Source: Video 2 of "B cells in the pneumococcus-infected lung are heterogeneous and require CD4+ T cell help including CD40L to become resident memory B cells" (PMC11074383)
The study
The authors infect mouse lungs with Streptococcus pneumoniae serotype 19F, usually twice one week apart, and study the B cells found in the lung afterwards, including resident memory B cells.

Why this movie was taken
To view memory B cells in intact lung tissue. A CD19-Cre PZTD reporter mouse with prior 19F infections was used at day 35, with no serotype 3 challenge. The lung-heart block was ventilated and perfused ex vivo in a transparent "crystal ribcage", and the lung surface was imaged by confocal microscopy. Magenta is TdTomato, which marks CD19+ PD-L2+ cells. Cascade Blue dextran was given to mark vessels, but no blue is evident in the first and last frames. Single panel; about 30 min of recording, played at 100x; no printed clock. Scale bar 30 µm.

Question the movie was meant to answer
Where are the labelled cells in the lung tissue, and what do their position and shape do over time?

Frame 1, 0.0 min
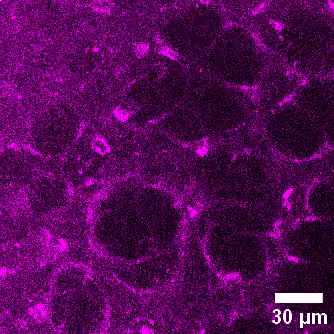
This is the surface of a living mouse lung, where thin-walled alveoli hold air and the septa between them carry capillaries, matrix and immune cells. Other work shows that repeated pneumococcal infection can leave resident memory B cells in the lung, many expressing PD-L2, which can become antibody-secreting cells when antigen returns. Here Cre in CD19-lineage cells allows TdTomato to report PD-L2 expression. With no serotype 3 challenge, the recording probes what these cells do at rest: whether they stay put, crawl along septa or change shape.

At the start, the alveoli are open, appearing as rounded dark airspaces, the largest about 50-60 µm across. The brightest TdTomato-like bodies, roughly 8-12 µm, are scattered singly or in loose groups in the septa and at the corners where alveoli meet, with no dense follicle-like cluster in view. Some are compact; others are elongated or curved along an airspace edge, as expected of cells fitted into a narrow wall. One forms a ring around a dark centre, perhaps a cell with a dim nucleus or a small vessel in cross-section.

The fainter glow outlining the septa is probably partly autofluorescence, so not every bright streak is a B cell. Without visible vessel dye, I cannot tell whether cells lie inside capillaries or outside them, and one frame cannot show motility.

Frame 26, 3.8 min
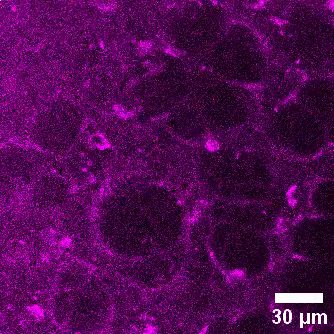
The labelled cells are mostly holding their places in the alveolar walls while some change outline, which fits resident cells probing locally rather than patrolling. Work in influenza-experienced mouse lungs likewise found resting resident memory B cells sparse, slow and probing the walls of nearby alveoli (PMC9044924). Nearly every bright body keeps its place beside the same airspace for almost 4 min. The shifts of about 2-3 µm, slightly more around the central junction, are shared with neighbouring septa, so the tissue itself is drifting slowly.

A cell at a junction above the central alveoli loses its irregular projection and becomes compact and round, while one near a small airspace becomes a clearer crescent. Cortical actin remodelling could do this. The cell beside the largest alveolus does more: from about 1.5 min its compact body dims and stretches along the wall, and by 3.8 min its brightest part lies about 6-7 µm from where it began. A small spot nearby stays fixed and keeps its brightness, so this is probably a cell extending and shifting its mass along the septum, though a new section is not excluded. The ring-shaped body persists with a slightly altered opening, still compatible with either a cell or a small vessel.

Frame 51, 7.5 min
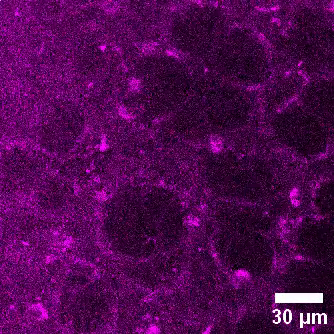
One labelled cell is now clearly crawling, which goes beyond local probing. A faint, loose body at the upper edge of an alveolus travels about 15 µm along the airspace margin in the direction of an elongated neighbour, most of it between 4.4 and 5.7 min (roughly 10 µm per minute). It then nearly stops as a brighter, compact body, still about 19 µm from that neighbour centre to centre, so the two are not evidently in contact. Nearby cells shift only a few micrometres with the drifting tissue, so drift cannot explain this. Such stop-and-go movement is common in lymphocytes and probably reflects actomyosin-driven crawling, although focus may add to the brightening.

The ring also loses its opening over the same interval: its outer side fades, leaving a compact, tapered body. Small spots just beyond it keep their places, which favours a cell withdrawing a curved extension over a small vessel, though a tilt in focus remains possible. The cell beside the largest alveolus gathers again into a compact spot, but about 7 µm farther along its wall than at the start, so its stretch ended in a short relocation. The crescent fills in, and most other cells stay put.

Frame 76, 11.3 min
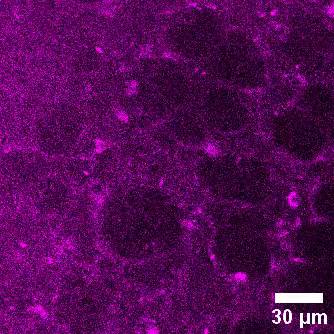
The labelled cells are back to holding position and reshaping, and the earlier crawl is not repeated: over nearly 4 min I see no cell clearly move along a septum. Bright bodies shift about 2 µm, in the same direction as the alveolar walls, which again points to tissue drift. The cell that crawled stays compact where it stopped. Crawling therefore looks brief or limited to a few cells.

Shape changes are gradual. The crescent tightens into a short oval, from about 11 to 8 µm long. The cell at the base of a lower alveolus stays a cap on its wall: its dim rim draws in from about 12 to 10 µm, but its bright core, 8-9 µm wide, hardly changes. Both could be retracting thin extensions by cortical contraction, while staying anchored to the wall, probably through adhesion. A two-lobed cell near the smaller airspaces becomes more ring-like, perhaps showing a dim nucleus. Several septal streaks fade too, so a change in focal plane may contribute to all three.

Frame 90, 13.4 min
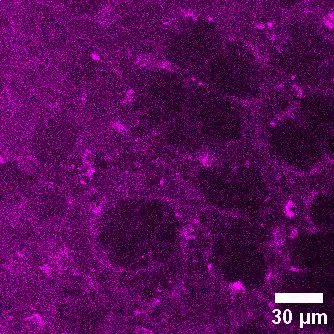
The lung tissue itself is now moving faster: alveoli and most labelled cells slide together by about 6 µm in 2 min, so nearly all of this displacement is passive. Probably the perfused lung is settling or its inflation is changing.

One cell departs from that shared motion and is probably crawling, the second clear case. It is the former ring, at a septal junction just above the largest alveolus. From about 11.8 min its compact wedge sends a strand down the septum, roughly 14 µm long in all; the strand's far end then brightens while the original site dims. By 13.4 min its brightest part lies about 10 µm beyond where drift would carry it, toward that alveolus, with a fainter piece trailing behind. A small spot some 7 µm beyond it keeps its place and brightness throughout, so a tilt in focus is an unlikely cause. Extending first and then moving the cell's mass forward is what a lymphocyte squeezing along a narrow wall would do.

The two-lobed cell opens from a near-ring into a C, consistent with cytoplasm around an unlabelled nucleus or with a bending cell. The cell at the lower alveolus's base stays compact and moves only with its wall, which supports firm anchorage.

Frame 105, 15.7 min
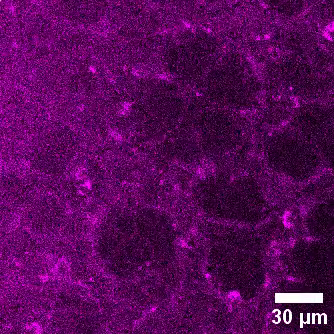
The lung continues its passive slide and is deforming only slightly, while most labelled cells ride along with their walls. Cells in the upper alveoli move about 7 µm in just over 2 min and those near the base of the field about 6 µm. That is a compression of about 1%, probably from changing inflation or settling of the perfused lobe.

Once that motion is subtracted, the cell that crawled down the septum above the largest alveolus is coming to rest. Its bright part creeps another 2-3 µm and then keeps pace with the tissue, while its trailing upper end follows by about 4 µm. It does not return, so the extension ended in a lasting move of about 12 µm, with the rear catching up as a retracting uropod might. The C-shaped cell keeps its curve throughout, as a cell holding a stable bent shape might, and the cell at the lower alveolus's base stays anchored.

The thin septum between two alveoli sharpens late, without a bright cell body, while some labelled bodies above dim. The optical plane is therefore crossing the tissue differently, so I would not read the dimming as cells leaving.

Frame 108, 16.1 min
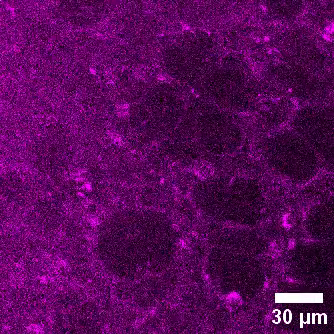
The labelled cells stay in their alveolar walls. Over these roughly 25 s most of them move only about 1-2 µm, so none shows a crawl that can be separated from tissue motion. Even a lymphocyte moving at 6-10 µm per minute would cover just 2.5-4 µm in this time, so only a fast or persistent mover would stand out. The C-shaped cell keeps its curve, and the cell at the lower alveolus's base remains on the same wall.

The cell above the largest alveolus holds its new place on the septum, with its bright part and the smaller spot beside it in nearly the same arrangement, so its crawl has ended for now. A cell in the upper alveolar region, the one that crawled near 5 min, changes from an irregular body to a banded square. Tissue jitter during line scanning could produce those bands, so I would not read them as fragmentation. The septum that had just sharpened partly fades again, another sign that the optical plane is shifting through the walls.

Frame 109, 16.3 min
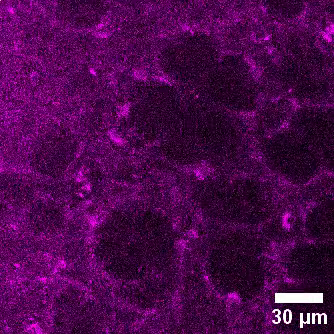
A different slice of the alveolar walls comes into view all at once, while the labelled cells keep their places. Within one frame, about 9 s, an airspace emerges in the formerly hazy tissue near the strand, other alveoli gain clearer edges, the general glow drops by about a sixth, and the thin septum between the two lower alveoli fades. The change is too sudden and field-wide for cell behaviour, and the lateral slide does not jump with it. A focus correction during recording therefore seems likelier than movement of the perfused lobe, though a small step in depth of the lung would look the same. That airspaces darken at once also suggests the earlier haze came mainly from focus rather than fluid.

The cells' new outlines are therefore mostly new cross-sections. A blurred cell beside the upper alveoli sharpens into a curved body about 13 µm long, and the cell at the lower alveolus's base dims, both without clear travel. The C-shaped cell keeps its opening across the step, so its curve is not peculiar to one plane. The banded cell regains an irregular outline, supporting scan jitter. The strand's spots also stay together, so no crawling is evident.

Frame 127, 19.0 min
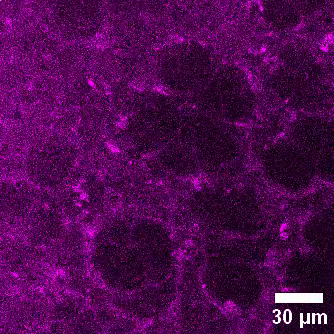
The labelled cells remain lodged in their alveolar walls while the lung slides beneath the field, so the dominant movement is again passive. Most cells, along with their airspaces, move about 5-8 µm in the same direction over 2.7 min. They creep until about 18.5 min, then cover roughly 2-4 µm in the last half-minute. Separated cells speeding up together points to a mechanical shift, probably a small change in inflation or settling of the lobe, rather than migration.

With that motion removed, no cell clearly crawls. The strand's spots stay together, and the curved cell beside the upper alveoli remains a slanted body about 10 µm long on the same wall, with only transient changes in outline. The C-shaped cell nearly closes into a ring between about 16.7 and 17.6 min and then reopens, keeping its length of about 11 µm and its place; a thin rim moving in and out of the section, or a small reversible fold of the cell, would both do this. The thin septum between the lower alveoli returns while nearby airspaces become hazier, so depth is drifting again.

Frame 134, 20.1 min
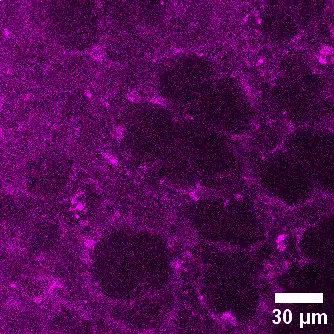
The lung is now sliding faster, still carrying its labelled cells along. Cells and alveolar walls across the field move together by about 6-8 µm in 1.1 min, roughly half of it after 19.7 min. That late pace, about 10 µm per minute, is as fast as the crawl seen earlier, so only the shared direction and distance identify it as passive. The nearly uniform shift suggests the lobe is translating more than compressing, probably through continued settling or slow inflation change.

Relative to their walls, the cells stay put. The slanted cell beside the upper alveoli keeps its tilt and length, and the cell at the lower alveolus's base remains a cap on its wall. The strand keeps its three parts, a bright body with a small spot on one side and a fainter trailing piece on the other, at unchanged spacing, so the cell that crawled there is still parked. Septa between neighbouring airspaces fade while others appear, so small changes in its outline are best put down to a change of plane.

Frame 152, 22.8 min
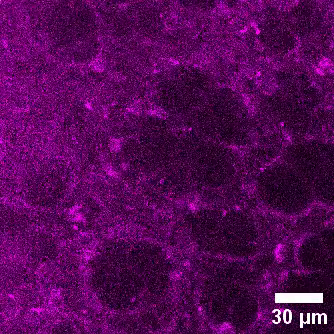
The slide of the lung is slowing, and the labelled cells still travel with their walls. Most cells and airspaces move together by about 6-8 µm in 2.7 min, fastest in the first half-minute and then near 2 µm per minute. A mechanical shift relaxing as inflation or perfusion settles probably explains this better than migration, since no cell clearly changes its place among its neighbours.

Outlines change only modestly. The strand's bright body, small spot and trailing piece hold their spacing, so the cell that crawled there remains at rest. The slanted cell beside the upper alveoli keeps its tilt but shortens from about 10 to 7-8 µm and dims, while a faint spot appears next to it. The two-lobed cell becomes a crescent again. Gentle cortical remodelling in anchored cells could do all this, but nearby septa and airspaces also sharpen or haze, so shifting depth explains at least part of it.

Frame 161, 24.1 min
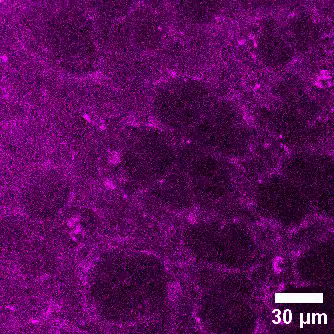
The slide of the lung has picked up again, with the labelled cells still riding in their walls. Cells and airspaces across the field move together by about 7-8 µm in 1.3 min, fastest between about 23.2 and 23.5 min. The earlier idea of a mechanical shift relaxing to rest therefore looks too simple; uneven, stick-slip settling of the perfused lobe against the ribcage or small pressure changes are more likely. The drift carries the cell at the lower alveolus's base out of view, so its loss is not emigration.

Relative to their neighbours, the cells stay put: two beside a central airspace keep a spacing of about 16-17 µm. The strand remains a chain about 12 µm long, without advancing in either direction. The crescent opens into a clearer C. These small changes fit anchored cells remodelling their edges, but nearby septa blur too, so changing depth may produce these outlines.

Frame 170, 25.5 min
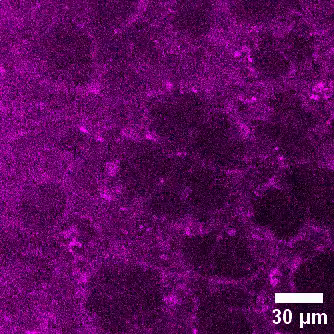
The lung's uneven slide continues, and the labelled cells still ride in their walls. Cells and airspaces together move about 7-8 µm in 1.4 min, creeping only 1-2 µm until about 24.7 min and then speeding up to roughly 7 µm per minute. This second slow-then-fast episode supports stick-slip settling of the lobe or small pressure changes over steady relaxation. No cell clearly crawls against that motion, and the pair beside the central airspace stays about 16-17 µm apart.

The strand's chain splits in appearance: its upper part becomes a diffuse patch, while its lower part stays a compact, irregular spot. The C-shaped cell partly fills in, as it has before. Beside a neighbouring airspace, a curved wall briefly becomes more continuous, then shows a forked bright patch by 25.5 min. An anchored cell extending a process could do this, but the largest alveolus loses its sharp edge over the same interval, so a new section through the septum is more likely.

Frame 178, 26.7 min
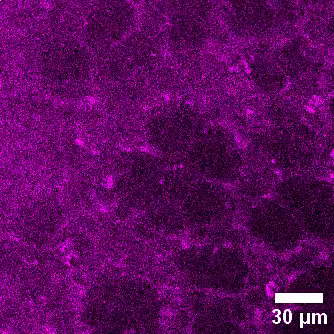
The lung keeps sliding, with its labelled cells still lodged in the walls: cells and airspaces move together by about 8 µm in 1.2 min. The pace is now nearly even, around 7 µm per minute, without the pause seen in the previous two intervals. That weakens a regular stick-slip cycle and fits slow settling or a gradual inflation change at least as well. The pair beside the central airspace stays about 17 µm apart, so neither cell is crawling.

The forked patch does not grow into a lasting process. It joins a continuous curved wall at 25.9 min, then breaks into spots and ends as a short bright piece, while the two small bodies beside it keep their spacing of about 8 µm. A thin septum between nearby airspaces emerges from about 26.2 min, so a shifting section explains this better than one cell extending. The strand's cluster gathers loosely, then is a chain again, without advancing relative to its wall.

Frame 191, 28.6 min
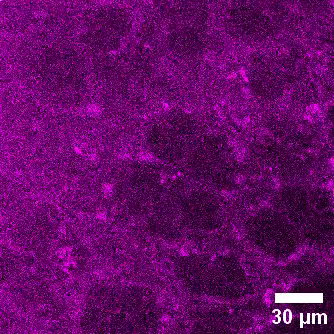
The lung's slide has nearly stopped, and the labelled cells stop with it, strong support for the view that the recent motion was passive. Cells and airspaces move together by about 3-4 µm in the first 20 s, another 1 µm or so by 27.3 min, then stay almost still. In the quiet 1.3 min that follows, a lymphocyte crawling at 6-10 µm per minute would cover 8-13 µm, yet no cell clearly does. The pair beside the central airspace remains about 17 µm apart, which suggests firm lodging in the septa.

Shape holds as well. A cell on the margin of an upper alveolus keeps the same bent form throughout, a slanted bar with a shorter side lobe, and only its sharpness varies. A cell moulded to the curve of its wall would look like this. Several alveoli become hazier, so depth is still shifting. Two spots along a central septum, each 2-3 µm wide, ride with the wall and are too small to be whole B cells; they may be sectioned processes or autofluorescent granules. A third beside them stays still as the lung slides past it, so it is a mark on the optics or ribcage and not part of a cell.

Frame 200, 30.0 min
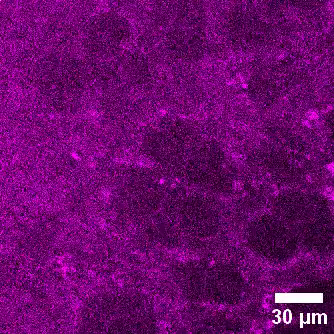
The lung resumes a slow slide after its brief pause, and the labelled cells are again carried in their alveolar walls. Well-separated cells move the same way by about 3-4 µm in 1.4 min, too small and too coordinated to be crawling, so the pause was not the end of settling.

The hook-like cell on the upper alveolus margin keeps its two limbs through 29.8 min, with one briefly dimming, so the bend is a fairly stable posture along the wall. It looks patchier at 30.0 min, but nearby septa blur too, as do the pair beside the central airspace. The third small spot again stays still while its two neighbours move on with the septum, as a mark outside the tissue would.

Over half an hour, the TdTomato-labelled cells mostly stay lodged in septa and at their junctions, with two likely crawls of about 12-15 µm and one shorter shift along a wall, each followed by rest. That fits resident surveillance at rest, although without vessel dye capillary lodging remains possible.

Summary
In this lung, TdTomato reports CD19-lineage cells expressing PD-L2, including memory B cells left by earlier pneumococcal infection. At 0.0 min they sit singly or in loose groups in alveolar septa and at their junctions, where scattered cells could meet antigen near the airspaces. No dense cluster is in view. Most keep their places, but three relocate by about a cell length and then rest. One beside the largest alveolus stretches and regathers about 7 µm along its wall between about 1.5 and 5 min. A faint body crawls about 15 µm along an airspace margin, mainly between 4.4 and 5.7 min. The former ring above the largest alveolus sends out a strand from 11.8 min and moves about 12 µm by 15.7 min, its rear following.

The parenchyma dominates the later motion. It slides unevenly from about 11 min, nearly stops between 27.3 and 28.6 min, then resumes, carrying cells and alveoli about 65-70 µm together over the recording, with only a few percent of compression. Changing inflation or settling of the perfused lobe is the likely cause, though stage drift is not excluded. Growing haze, reset in a single frame at 16.3 min, makes late shapes less certain.

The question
The movie answers this partly. Location is clearest at 0.0 min: the bright bodies lie in alveolar walls and at septal junctions, dispersed rather than packed. Most remain beside the same airspaces through 13.4, 19.0 and 24.1 min, so they are largely sessile once tissue drift is subtracted; the quiet interval from 27.3 to 28.6 min agrees. Movement comes as rare, short bouts within the first 16 min, none lasting more than a few minutes. Resting resident memory B cells in influenza-experienced lungs were likewise sparse, slow and seen probing alveolar walls (PMC9044924). Outlines also change in place, but focus shifts prevent firm separation of remodelling from new cross-sections. Without visible vessel dye, intravascular and interstitial cells cannot be told apart, and half an hour cannot establish long-term residence.

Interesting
1. The two crawls differ. One is a quick glide that stops 17-19 µm short of an elongated neighbour, so contact is not shown; the other extends a strand first and pulls its mass and rear after it, while a small spot beside it stays fixed. Both could be brief searches between resting sites. I am fairly sure of the movements, less of the cells' identity. Drift-corrected z-stacks with labelled T cells and macrophages, with and without integrin or chemokine-receptor blockade, would test what starts and stops them.

2. The cell near the smaller airspaces shortens from about 15 to 11 µm in the first 11 min, then keeps much the same C shape and place, apart from a near-closure around 17 min. It might be folded around a small airspace wall, or simply showing a dim nucleus. Confidence in active remodelling is low. A nuclear dye, a membrane or actin reporter and fast volumetric imaging would separate these.

3. Airspaces lose contrast up to 16.1 min, regain it within one frame at 16.3 min, then lose it again to 30.0 min. Video 1 shows a similar slide and the same step at the same frame, so the two are probably parts of one recording. Such an instant, shared reset suggests drifting focus that was corrected, and makes fluid entering alveoli or deflation less likely for the early haze; the later haze could still include either. Pressure and lung-weight records, an airspace dye and logged focus positions would settle this.

